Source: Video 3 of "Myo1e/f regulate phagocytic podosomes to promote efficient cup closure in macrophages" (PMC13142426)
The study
The authors compare wild-type RAW 264.7 mouse macrophages with cells lacking myosins 1e and 1f as they take up antibody-coated targets, following F-actin and the deformation of soft beads.

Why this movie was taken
It is a live example of wild-type behaviour (if the match is right). The cell expresses mEmerald-Lifeact, which labels F-actin (magenta to white, brighter where there is more). The targets are soft, IgG-coated hydrogel beads (DAAMPs, about 8.8 µm, about 1 kPa), drawn as surfaces coloured by local curvature: purple convex, orange indented, scale 0.3 to -0.3 steradians. Left panel: actin and beads; middle: beads alone; right: actin alone. Several beads are in view, though the legend speaks of one. Lattice light-sheet volumes, one every 6.24 s; the printed clock (min:s) runs from 00:00 to 12:47. Scale bar 10 µm.

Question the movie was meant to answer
How is F-actin arranged where the cell touches a bead, how does this change over time, and does the bead's shape change with it?

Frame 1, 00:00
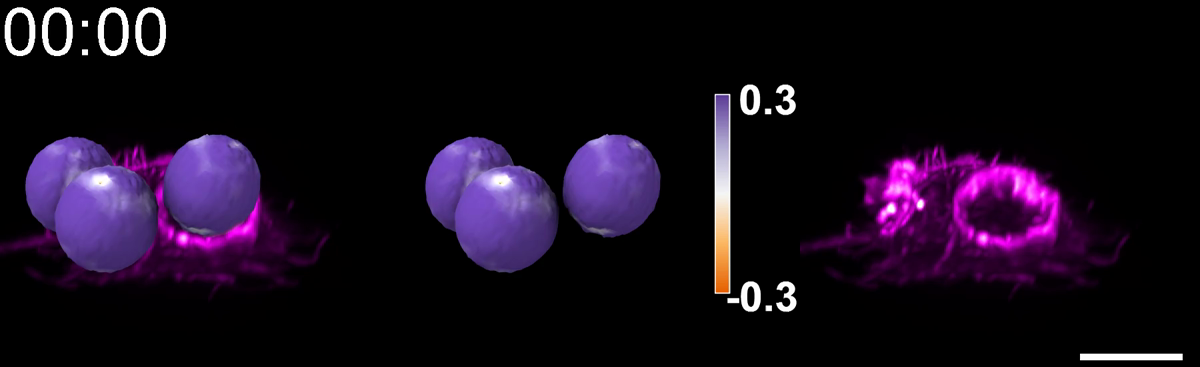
This macrophage is already engaged in phagocytosis: it has built an F-actin cup against the lone bead and a second, less organised contact beside the paired beads. From other work, Fcγ receptors binding IgG on a target trigger Src-family and Syk kinase signalling, which drives Arp2/3-branched actin assembly. Polymerisation pushes the membrane around the target, while myosins and adhesion to the target help the rim grip, squeeze and finally close. Class I myosins link membrane to actin, and myosins 1e and 1f are thought to help organise this cup. A 1 kPa bead yields to such forces, so its shape can report where the cell pushes.

At the lone bead, Lifeact marks a continuous but uneven ring with thicker clumps and one intense spot, perhaps podosome-like "teeth" forming within the cup. The ring's centre is actin-poor, and the bead still rises above it, so engulfment looks partial. Near the paired beads, F-actin gathers in irregular patches and puncta, suggesting an earlier or less orderly contact. Thin spikes, probably filopodia or microvilli, stand on the upper surface, and fine processes spread at the base.

The beads remain almost wholly convex; only small pale patches, including one under the lone bead near the actin ring, hint at local flattening, with no clear indentation.

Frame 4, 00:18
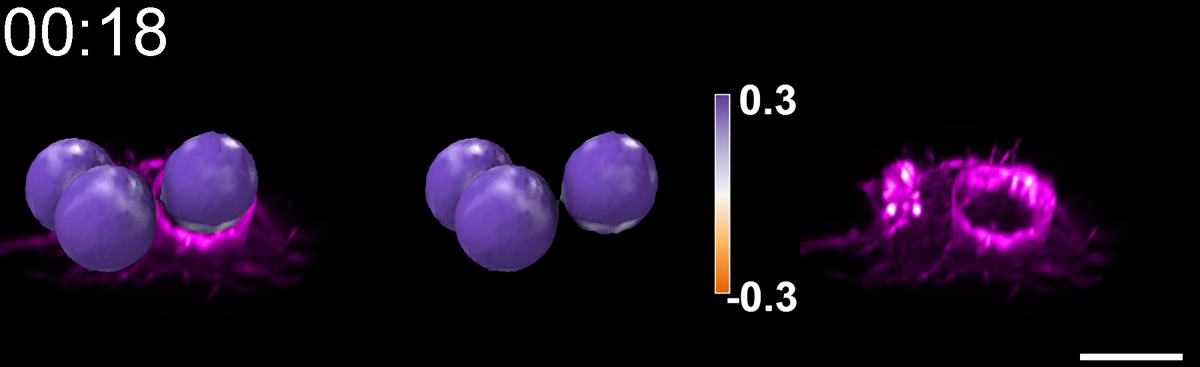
The macrophage holds its cup around the lone bead without visibly closing it, while the actin within the cup turns over in seconds. The Lifeact ring keeps its actin-poor centre and roughly its size, but the intense spot on the near rim disperses within about 12 s. On the far wall, actin concentrates into short bars running down the cup, best defined by 00:18. These are probably the podosome-like "teeth" suggested earlier, with local Arp2/3-driven assembly rebalanced against disassembly, though folds in the membrane could look similar.

The lone bead's lower pale patch has become a band along the rim and stays there from 00:06, suggesting that the actin ring is flattening the gel. It shows no clear indentation. The pale spot on top of the front paired bead fades away from any visible actin, so it was probably surface-reconstruction noise.

Beside the paired beads, one actin punctum persists while a neighbour dims and another brightens by 00:18, suggesting foci with different lifetimes.

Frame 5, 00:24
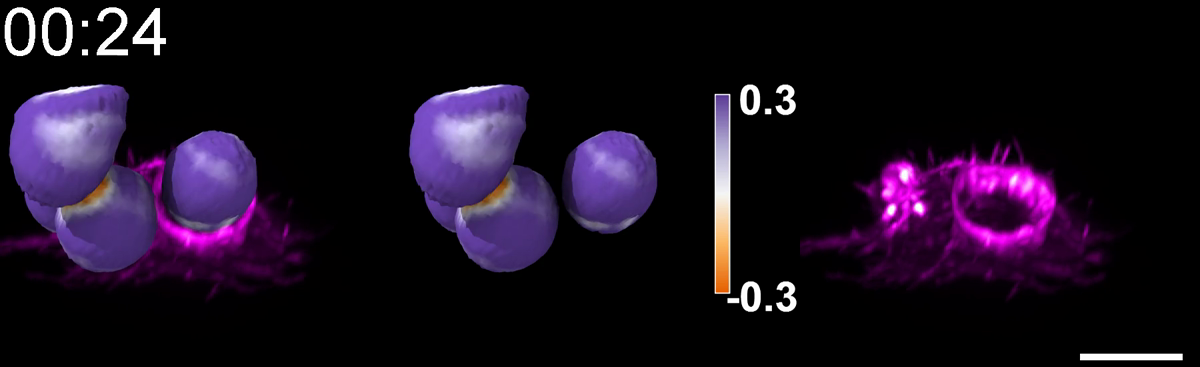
The macrophage shows no response to a fourth bead that appears above the paired beads within one 6 s interval, too fast for the cell to have pulled it in. It is probably a loose bead moving through the medium during the scan. Its cut-off top fits the edge of the imaged volume or that motion, rather than actin-driven squeezing. Where it meets the front paired bead, that bead shows the first clear indentation, but no Lifeact structure is visible at this junction. Bead-on-bead contact, or the surface reconstruction splitting two touching objects, explains it better than the macrophage pushing.

The cell's own cup keeps its size and actin-poor centre, and the lone bead keeps its pale lower band, so engulfment has not visibly advanced. Short actin bars still line the far wall, consistent with persistent teeth or membrane folds. Beside the paired beads, the foci stay in place while their brightness shifts, continuing the local actin turnover seen earlier; nothing yet ties this to the new bead.

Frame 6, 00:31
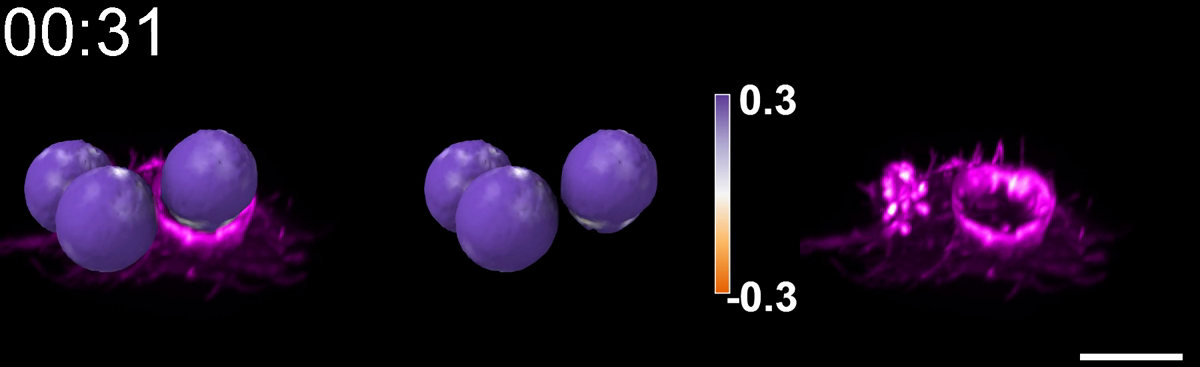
The macrophage's cup goes on holding after the fourth bead disappears within one interval and the front paired bead becomes fully convex again. A loose bead passing during the scan explains both changes, with the indentation probably a surface-splitting error, although an elastic gel could also rebound this quickly. Either way, it gives no evidence of force from the macrophage.

Beside the paired beads, the macrophage's F-actin remains a tight cluster of about ten puncta, roughly as many as 6 s earlier, but their brightness shifts: one basal focus dims while another just above it brightens. Local actin is being redistributed among podosome-like foci, as other work describes at phagocytic contacts, and neither bead is indented there.

The cup around the lone bead keeps its size, actin-poor centre and far-wall bars, and the bead's flattened lower band persists beside the rim. The bead has nevertheless eased upward by about 0.5 µm since the start, while the front bead has not moved. The cup is holding rather than advancing, and it may be pushing the bead slightly outward or losing grip.

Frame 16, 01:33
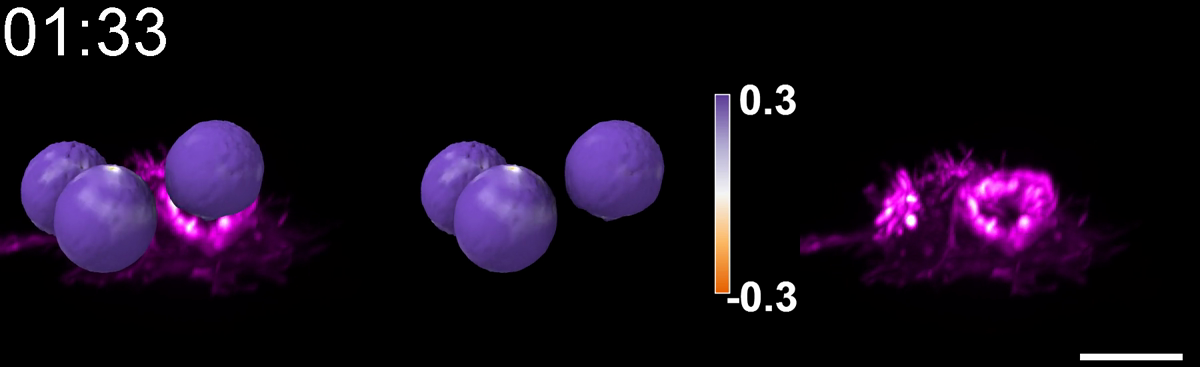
The macrophage is now filling in and tightening its cup. F-actin extends inward from the ring, roughly halving the width of the actin-poor centre, mostly between 00:49 and 01:14, while the outer rim nearly keeps its diameter. Lifeact resolves into inward-pointing bars, then bright foci on the inner edge by 01:33. This supports podosome-like teeth over simple folds, probably with new branched-actin assembly and perhaps myosin-driven contraction.

This is not engulfment: the lone bead rises another 1 µm or so, and its lower flattened band fades, leaving it almost uniformly convex. The narrowing cup may be squeezing the soft bead outward; in similar RAW cells, squeezing at the base of a soft target can stall uptake or even expel it (PMC8585483). The lift began before the infill, however, so the bead may also be slipping as its grip loosens, and a shallower cup would expose more of its actin-lined wall to view.

At the paired beads, the puncta reorganise into slanted streaks, with two bright foci by 01:33, but no lasting indentation accompanies them. Between the contacts, short dorsal spikes become a denser tuft.

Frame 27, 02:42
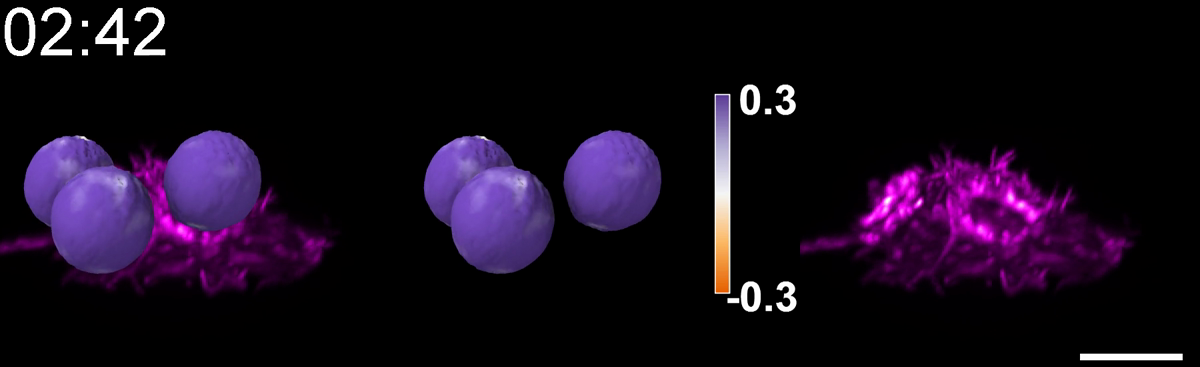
The macrophage completes the inward actin wave and then dismantles most of it, without taking in the bead. Lifeact foci and bars fill the ring's actin-poor centre between 01:58 and 02:17. The infill then breaks into isolated puncta, and by 02:42 a thinner, dimmer, flattened ring surrounds a reopened centre. Actin disassembly has probably overtaken Arp2/3-driven assembly, although a tilting cup could contribute to the flattening.

The cup appears to shove the bead sideways as well as up. A bright actin patch builds on the wall away from the paired beads from 01:52, strongest near 02:04, and the lone bead moves about 1.2 µm toward them by 02:04, then returns as the patch fades. The front bead hardly moves, so this is not simple drift; lopsided pushing by actin is the likeliest reading, though uneven grip could do it.

The bead stays high until about 02:11, then sinks about 1.3 µm by 02:42 as the infill clears. It may settle as the cup relaxes, though renewed pulling is possible. It remains convex, so any force leaves no resolved dent.

Fine spikes now project from the cup's upper edge. Beside the paired beads, the two bright foci disperse and the streaks merge into a longer oblique band.

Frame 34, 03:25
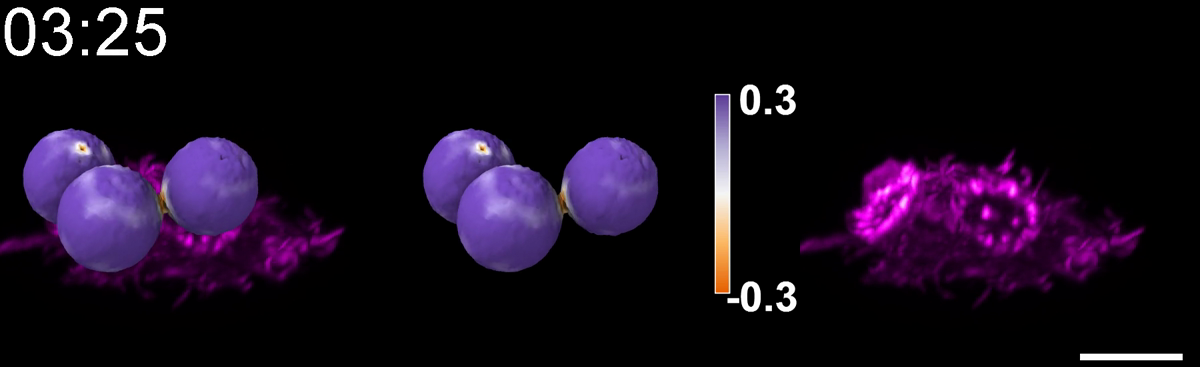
The macrophage rebuilds both contacts out of step with each other. At the lone bead, disassembly continues until about 02:54 to 03:07, leaving a faint ring, and the bead settles a further 0.6 µm, back to its starting height. From 03:13 actin returns, and by 03:25 it forms a rounder ring of discrete foci, some standing inside the dark centre. This second assembly phase at the same site suggests that the cup was not abandoned, and probably that Fcγ receptors are still driving Arp2/3-dependent teeth.

Beside the paired beads, scattered puncta consolidate by 03:07 into two parallel, beaded bands that then read as a narrow ring, with a fainter sheet extending beyond it by 03:25. The contact now looks like a second cup seen obliquely, probably against the rear bead. While the main ring is weakest, a ruffle also folds up at the cell edge farthest from this second cup, so protrusion continues elsewhere.

The front paired bead shifts roughly 0.7 µm toward the lone bead, and an indentation appears where they meet. A merged or poorly separated surface explains it as well as real squeezing. The small pit on top of the rear bead lies away from resolved actin, so force there remains unproven.

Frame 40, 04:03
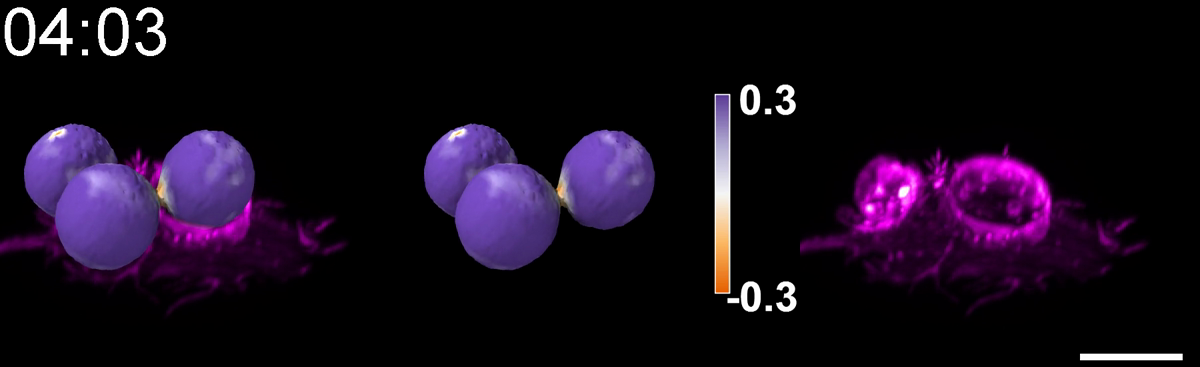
The macrophage now turns its rebuilt ring into a broad phagocytic cup around the lone bead. From 03:25 to 04:03 the F-actin rim widens from about 8 to 10 µm, roughly the bead's own diameter, while its far edge climbs. Separate foci give way to a smoother, nearly continuous lip by 03:57, with small puncta persisting beneath its near side and faint foci inside. Probably, Arp2/3-driven assembly is now pushing membrane outward along IgG, with teeth left behind the advancing lip; this movie does not show the myosins that may tether that membrane. The bead itself rises about 0.8 µm as the cup grows under it, so it may be carried or pushed outward. It stays exposed, so closure has not begun.

The second contact also rounds from slanted bands into a cup with a sheet-like wall, supporting my earlier reading, and gains an intense focus at 04:03.

The bead-to-bead indentation persists but weakens after 03:38, while the lone bead stays convex beside the lip. The pits and pale patches on the rear bead's top shift from frame to frame, favouring surface noise over force.

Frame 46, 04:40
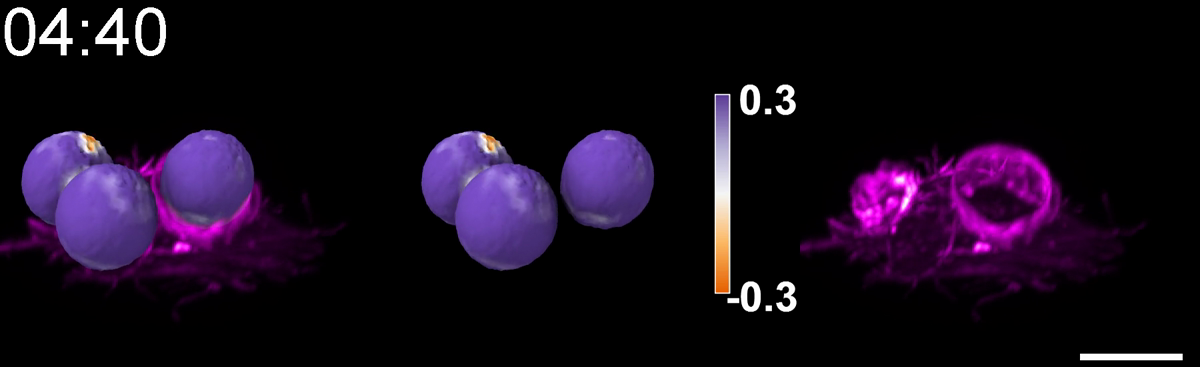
The macrophage keeps raising its cup around the lone bead, but unevenly. The bead stays put while the far lip climbs about 1 µm and the cup's width holds near 9-10 µm, so growth has switched from widening to wrapping; tilting of the rim could contribute. The near lip stays low and smooths into a band. The far wall gains puncta and fine ridges, fitting teeth behind an advancing lip, probably still fed by Arp2/3.

Most puncta under the near lip fade. One brightens, stretches into a bar of roughly 2 µm at 04:28, then lies apart from the rim by 04:34, perhaps a tooth shed as the lip advances.

In the second cup, the bright focus extends into a streak along the side facing the first, while fine spikes spread between them.

The bead-to-bead indentation is gone by 04:15 as the surfaces separate, favouring contact or poor surface separation over cup squeezing. Only a faint lower band suggests flattening by the cup; the flickering pits on bead tops are probably noise.

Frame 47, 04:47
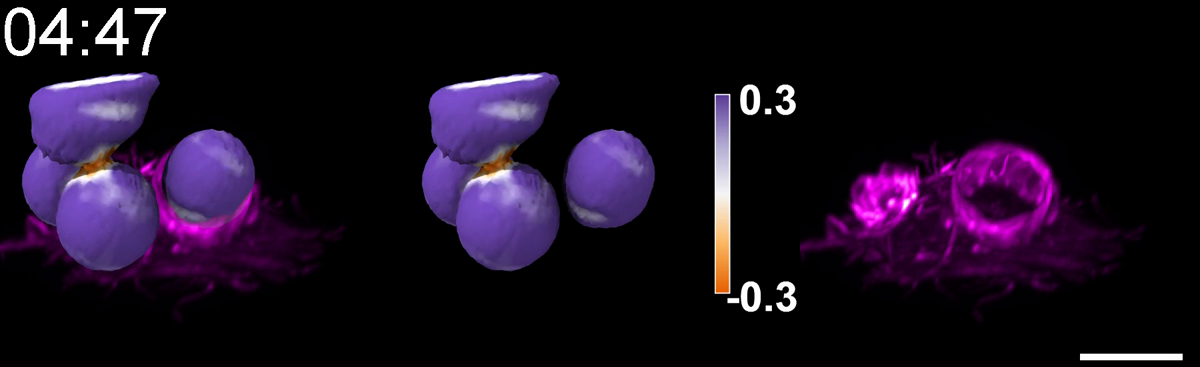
The macrophage shows no response to a bead that abruptly appears above the paired beads, joined to the front one by a strongly concave neck. Like the 00:24 visitor, it arrives within one interval and looks cut off and skewed, so it is probably a loose bead moving through the volume during the scan. No Lifeact structure reaches the neck, which makes a merged surface more likely than a cell-made dent.

The main cup keeps its width and height, so the lip has paused at least briefly, while the bright actin focus beneath its near side dims. The lone bead's pale lower band is more distinct beside the rim, consistent with mild flattening by the cup, but one frame is within the usual flicker.

In the second cup, the one-sided actin streak gives way to shorter bright bars and foci around a small dark centre. Actin has probably been redistributed around this contact by rapid local turnover, again suggesting podosome-like teeth.

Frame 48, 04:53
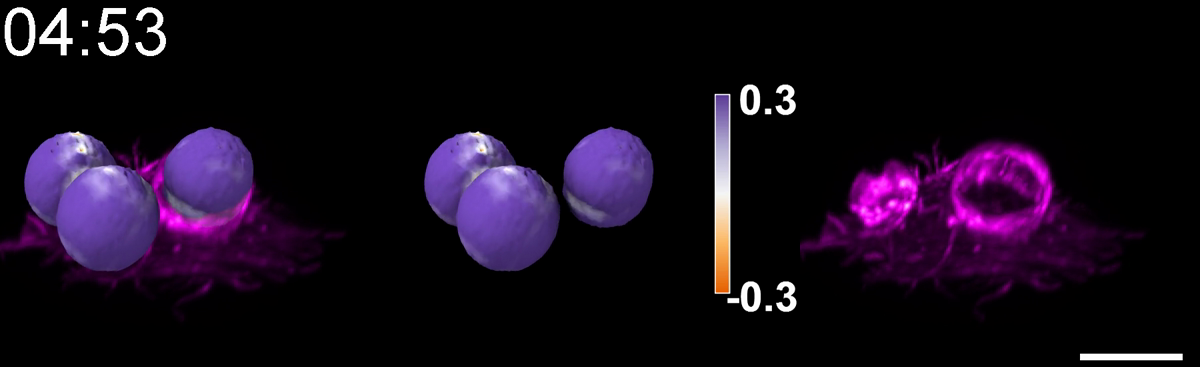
The macrophage keeps its main cup at the same width and height for another interval, so the pause in lip advance continues. Lifeact still marks the rim and the fine ridges down the far wall, and small bright foci stand out on the near rim on the side facing the second cup. This is probably local actin turnover within a stable cup. The lone bead's pale lower band persists just above the near rim, which modestly strengthens the case for mild flattening by the cup, though there is still no indentation.

In the second cup, the short bars break up into more separate puncta within the same footprint, again fitting rapidly remodelled podosome-like teeth.

The visiting bead has gone and the front bead is convex again where the neck was, supporting a passing bead and a merged surface rather than force from the cell. Tiny pits on the rear bead's top lie away from resolved actin and are probably noise.

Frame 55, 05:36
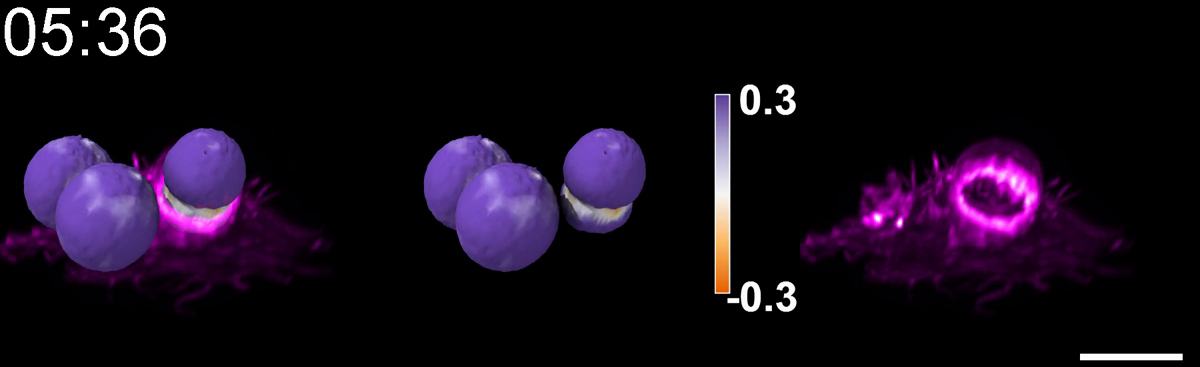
The macrophage now squeezes the lone bead, giving the first convincing link between its F-actin and target deformation. The main Lifeact ring narrows from about 10 to 8 µm and thickens and brightens, especially from 05:12 to 05:36. Alongside it, the bead's pale lower band develops into a waist with weakly concave patches. The bead's upper lobe narrows slightly while its base extends about 0.5 µm, as expected of a constricted elastic gel. This persistent waist beside the actin ring strengthens my earlier flattening reading. Arp2/3-driven teeth pushing inward, myosin II contraction, or both could supply the force; Lifeact cannot separate them.

A faint actin sheet remains above the bright ring, probably membrane wrapping ahead of the constricting belt, while bars line the far wall like teeth. Closure is not visible.

The second cup loses most of its puncta, leaving a faint wall and two bright basal foci by 05:24. It is probably disassembling locally without lasting bead deformation, as the main cup strengthens.

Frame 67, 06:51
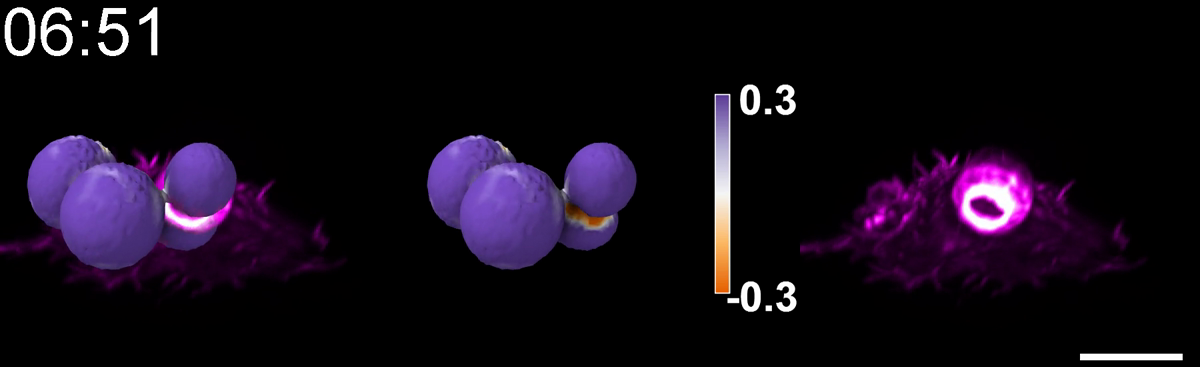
The macrophage now cinches its cup into a dense actin belt that deeply indents the lone bead. The ring's opening shrinks from about 6 to 3 µm, two thirds of it by 06:14 and the rest more slowly, while separate inner-edge foci merge into a thick, bright, nearly continuous band. The bead's waist turns strongly concave from 06:14 beside that band, dividing it into two lobes; this confirms the squeezing inferred at 05:36. Merged teeth pushing inward through Arp2/3-driven assembly, a myosin II-contracted belt, or both could do this. In similar cells, teeth accounted for early constriction but not for the stronger squeeze past the halfway stage, which fits added myosin II contraction (PMC8585483). The slowing may reflect rising gel resistance.

Belt and bead also sink roughly 1-1.5 µm toward the cell while the front paired bead barely moves, so this constriction accompanies inward pulling, unlike the bead's earlier rise. The wall above the belt brightens into a ridged sheath, probably wrapping the upper lobe, but closure is not visible.

In the second cup, the two basal foci fade, then puncta return around a faint loop by 06:51, so it is remodelling weakly rather than fully disassembling.

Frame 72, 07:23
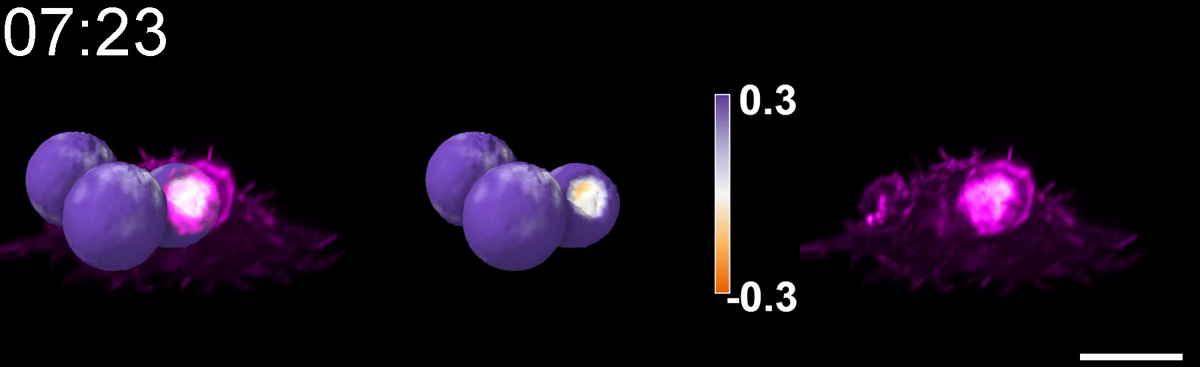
The macrophage now swallows the lone bead in a sudden jump, probably by elastic snap-through, then closes actin over it. Until 07:04 the belt holds two lobes apart. By 07:10 the exposed upper lobe has collapsed to a small nub inside the ring, while the inner lobe has swollen into a rounded bead about 8 µm across. Gel seems to have passed inward rather than been bitten off: no fragment remains outside, and such crosslinked beads cannot easily be severed (PMC8585483). The same work describes dumbbell-shaped beads suddenly 'popping' into the cup, which it attributes to elastic recoil. Continued constriction and inward pulling, or the belt slipping over the upper lobe, probably tipped the balance. Recovery looks incomplete, since the bead measured nearly 10 µm before squeezing, although signal loss inside the cell could make it look smaller.

The belt dims by 07:16, once the gel no longer stretches it, and its actin-poor opening shrinks and fills by 07:23 as the nub flattens into a weakly concave patch beneath the plug. Inward-growing Arp2/3 teeth, contraction, or both could close it. Lifeact does not show membrane fission, so a sealed phagosome is likely but unproven.

The second cup only reshuffles puncta around its faint loop. The pale spots on the other beads come and go away from visible actin, so they are probably noise.

